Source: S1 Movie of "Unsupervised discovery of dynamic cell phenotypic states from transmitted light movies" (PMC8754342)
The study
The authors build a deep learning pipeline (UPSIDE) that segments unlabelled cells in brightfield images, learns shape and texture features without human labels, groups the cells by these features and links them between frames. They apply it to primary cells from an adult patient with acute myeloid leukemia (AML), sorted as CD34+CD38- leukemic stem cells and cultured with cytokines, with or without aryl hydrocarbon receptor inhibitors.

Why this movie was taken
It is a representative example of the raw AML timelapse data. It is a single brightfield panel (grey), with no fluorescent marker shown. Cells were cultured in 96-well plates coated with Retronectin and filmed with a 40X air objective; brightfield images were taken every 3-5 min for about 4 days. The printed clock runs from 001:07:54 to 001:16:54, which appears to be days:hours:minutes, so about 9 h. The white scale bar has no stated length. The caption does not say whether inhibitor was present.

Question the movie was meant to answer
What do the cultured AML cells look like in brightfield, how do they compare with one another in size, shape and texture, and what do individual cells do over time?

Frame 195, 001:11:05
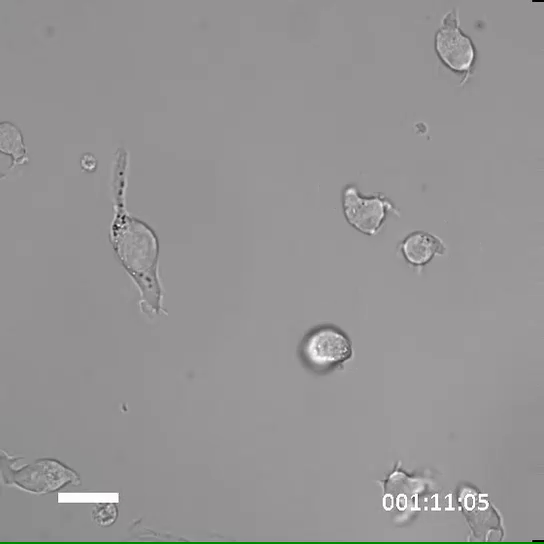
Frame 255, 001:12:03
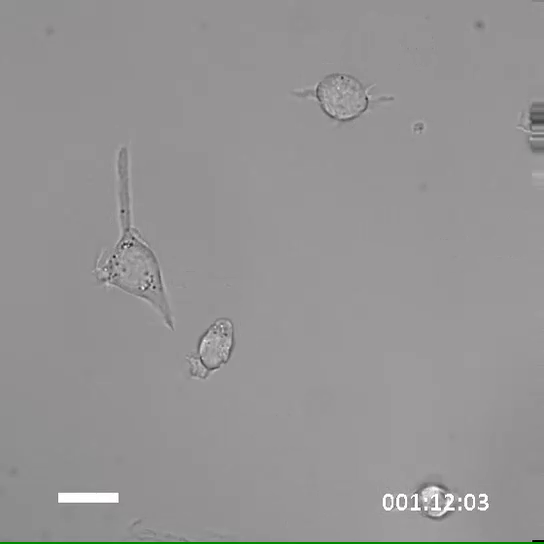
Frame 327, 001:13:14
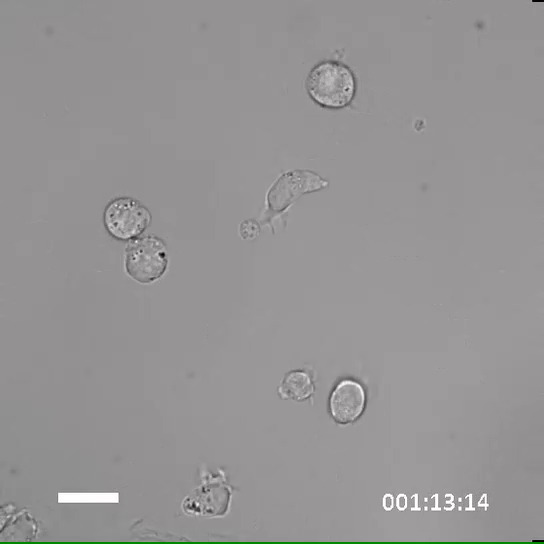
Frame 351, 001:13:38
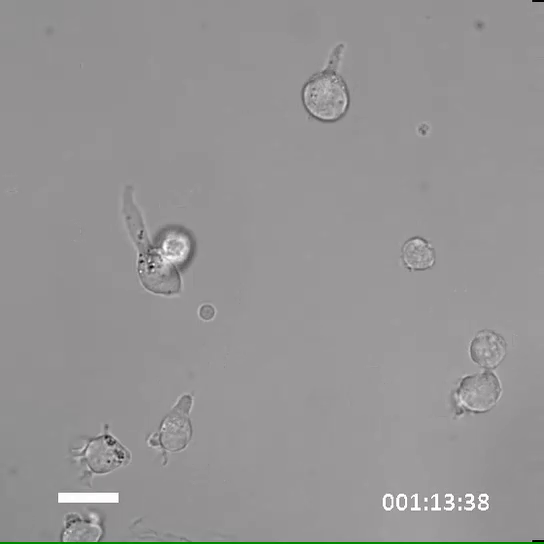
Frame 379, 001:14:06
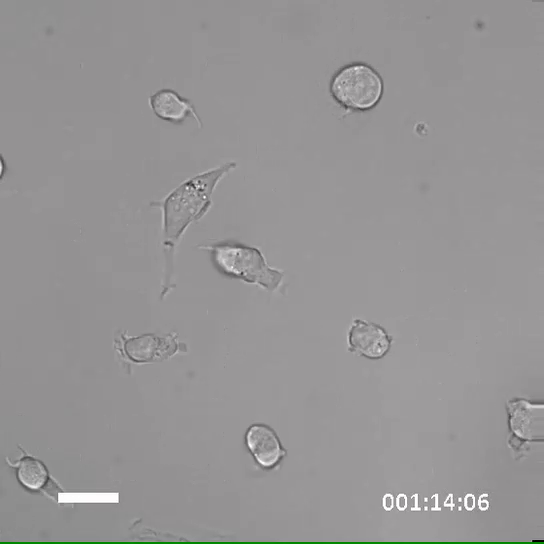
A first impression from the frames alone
Division axis and first daughter process reuse the mother's anchored axis. Seen: the mother keeps an upper process tip nearly fixed from about 11:05 to 12:15, with the opposite process pointing down and slightly right. After rounding, she divides roughly along that axis. At 13:20-13:38 a daughter puts out a process within the track of the mother's lost one, and later a daughter tail ends near the mother's lower end. Established: in adherent cells, retraction fibres and adhesion geometry can orient the spindle and guide respreading. Inference: even a weakly adherent, fast-moving leukemia cell may keep adhesion memory through mitosis, perhaps via unseen fibres or residual membrane and integrin. One division could coincide by chance.

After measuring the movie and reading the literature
One leukemia cell divides roughly along its length
In the one division that could be followed, a stretched leukemia cell split roughly along its former long direction, but its two daughters did not clearly reoccupy the mother's outline, so this does not show that the cell remembers where it was attached.

The claim needs many divisions compared with a shuffled null, a view of the residual fibres, and daughters that reoccupy the mother's outline. The first two cannot be had here: there is one division, no marker and a compressed video. The third was tested and came out near chance.

The mother is a large granular cell stretched between an upper and a lower process. Over frames 194-271 its upper tip stayed within 5 px (SD) sideways but wandered 43 px vertically, while its axis was steady at 13 +/- 3 degrees. It withdrew both processes and rounded by about frame 291. The daughters first separated at 22 degrees and stayed at 22-34 degrees until frame 327. So in 1 of 1 division the axis was kept to 6-20 degrees, which a random axis does 10-22% of the time.

Reuse of the mother's sites is weaker. The upper daughter's process at frames 333-347 lies wholly in the mother's footprint, which only 3-10% of rotations match. It also lies wholly in the outline the round daughters occupied minutes before, so it may be a trail of the daughter itself. Against that reading, at frame 351 the part newly reached beyond that outline is 72% inside the mother's footprint, matched by 3% of rotations; but it is only 102 pixels. The lower daughter's first protrusion is 0% in the mother's footprint. Overlap of the pair with the mother is close to that of a rotated footprint (0.25 v 0.29 at frame 341; 0.24 v 0.25 at 355), somewhat above it at 344 and 351, and nil by 363-379. The same measure readily recognises the mother, 0.79 v 0.29. The later tail ends 15-50 px from the mother's lower end.

The same cell had rounded once before without dividing (frames 145-184), kept an upper stump, and re-stretched about 40 degrees away. That single comparison suggests that rounding need not preserve the axis.

The source paper's text and the AML figures opened say nothing about division axis. Long-axis division and respreading along retraction fibres are well described in adherent cells, nearest in PMC7614879, also PMC4910015 and PMC12193269; PMC7521479 shows alignment without a physical memory. What would be new is only the cell type, in one event. My reading, about 70%: an ordinary or coincidental long-axis division, then independent repolarisation of two motile daughters. The cause of the axis match is untested.

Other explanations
1) Adhesion memory through retraction fibres. FOR: known in adherent cells; axis within 20 deg; D1's process at 351 in the track. AGAINST: no fibre resolved (a faint vertical streak above the round cell in 287-305 cannot be told from codec residue); D2 0% in the track; footprint near chance. About 20-25%. 
2) Shape-based spindle alignment without a physical memory. FOR: would explain the axis without reoccupation. AGAINST: no spindle image; cell nearly round before the furrow. About 30% for the axis. 
3) Chance. FOR: n=1, chosen after viewing; random axes match 10-22% of the time. AGAINST: one D1 process matches too. About 40-50% for the axis. 
4) General axis persistence of these cells. FOR: this mother changed by a median of 6 deg over 50-75 min. AGAINST: earlier in her own track the median was 66 deg, other large cells 19-50 deg (rough tracks); and 1 non-mitotic rounding of this cell (145-184) was followed by an axis change of about 40 deg, although an upper stump was kept. About 10%. 
5) Identity swap of daughters while D1 is out of focus at 336-338. Positions are continuous. About 10%.

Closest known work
Nearest: PMC7614879 (opened): MCF10A; retraction fibres as memory of interphase shape guiding spindle and respreading; RasV12 severs them and daughters escape the mother footprint, scored by Jaccard. Same question and measure; differs in adherent epithelial cells, many divisions, fibres imaged. Left as new here: only the cell type (primary AML on Retronectin), in 1 division. 
PMC4910015 (opened): interphase geometry predicts division axis within 30 deg in 55% of cells (65% if elongated); caveolin-1, active beta1 integrin. This cell falls within that scatter. 
PMC12193269 (opened): HeLa, NIH/3T3; prometaphase axis predicts better than interphase axis; FAK. 
PMC7521479 (opened): long-axis alignment can arise without a physical memory. 
PMC10104879, PMC5781326 (listings only): mitotic integrin adhesion; fate of haematopoietic precursor divisions. 
Searches on leukemia, leukocyte and haematopoietic division axis found no match, in open titles and abstracts only.

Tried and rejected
A second division: the bilobed upper-right cell at 238-244 is one cell changing shape; touching pairs near 28-34 and 333 were separate cells that met. Small cells move too far between images to track. Fibre detection by averaging and high gain: blocked by compression residue. Automated tracks of other large cells contain contacts and gaps (D1 gives 5 lagged pairs), so persistence figures are rough. Process angles by PCA at 333, 351, 355 and 359 were unreliable and are not used.

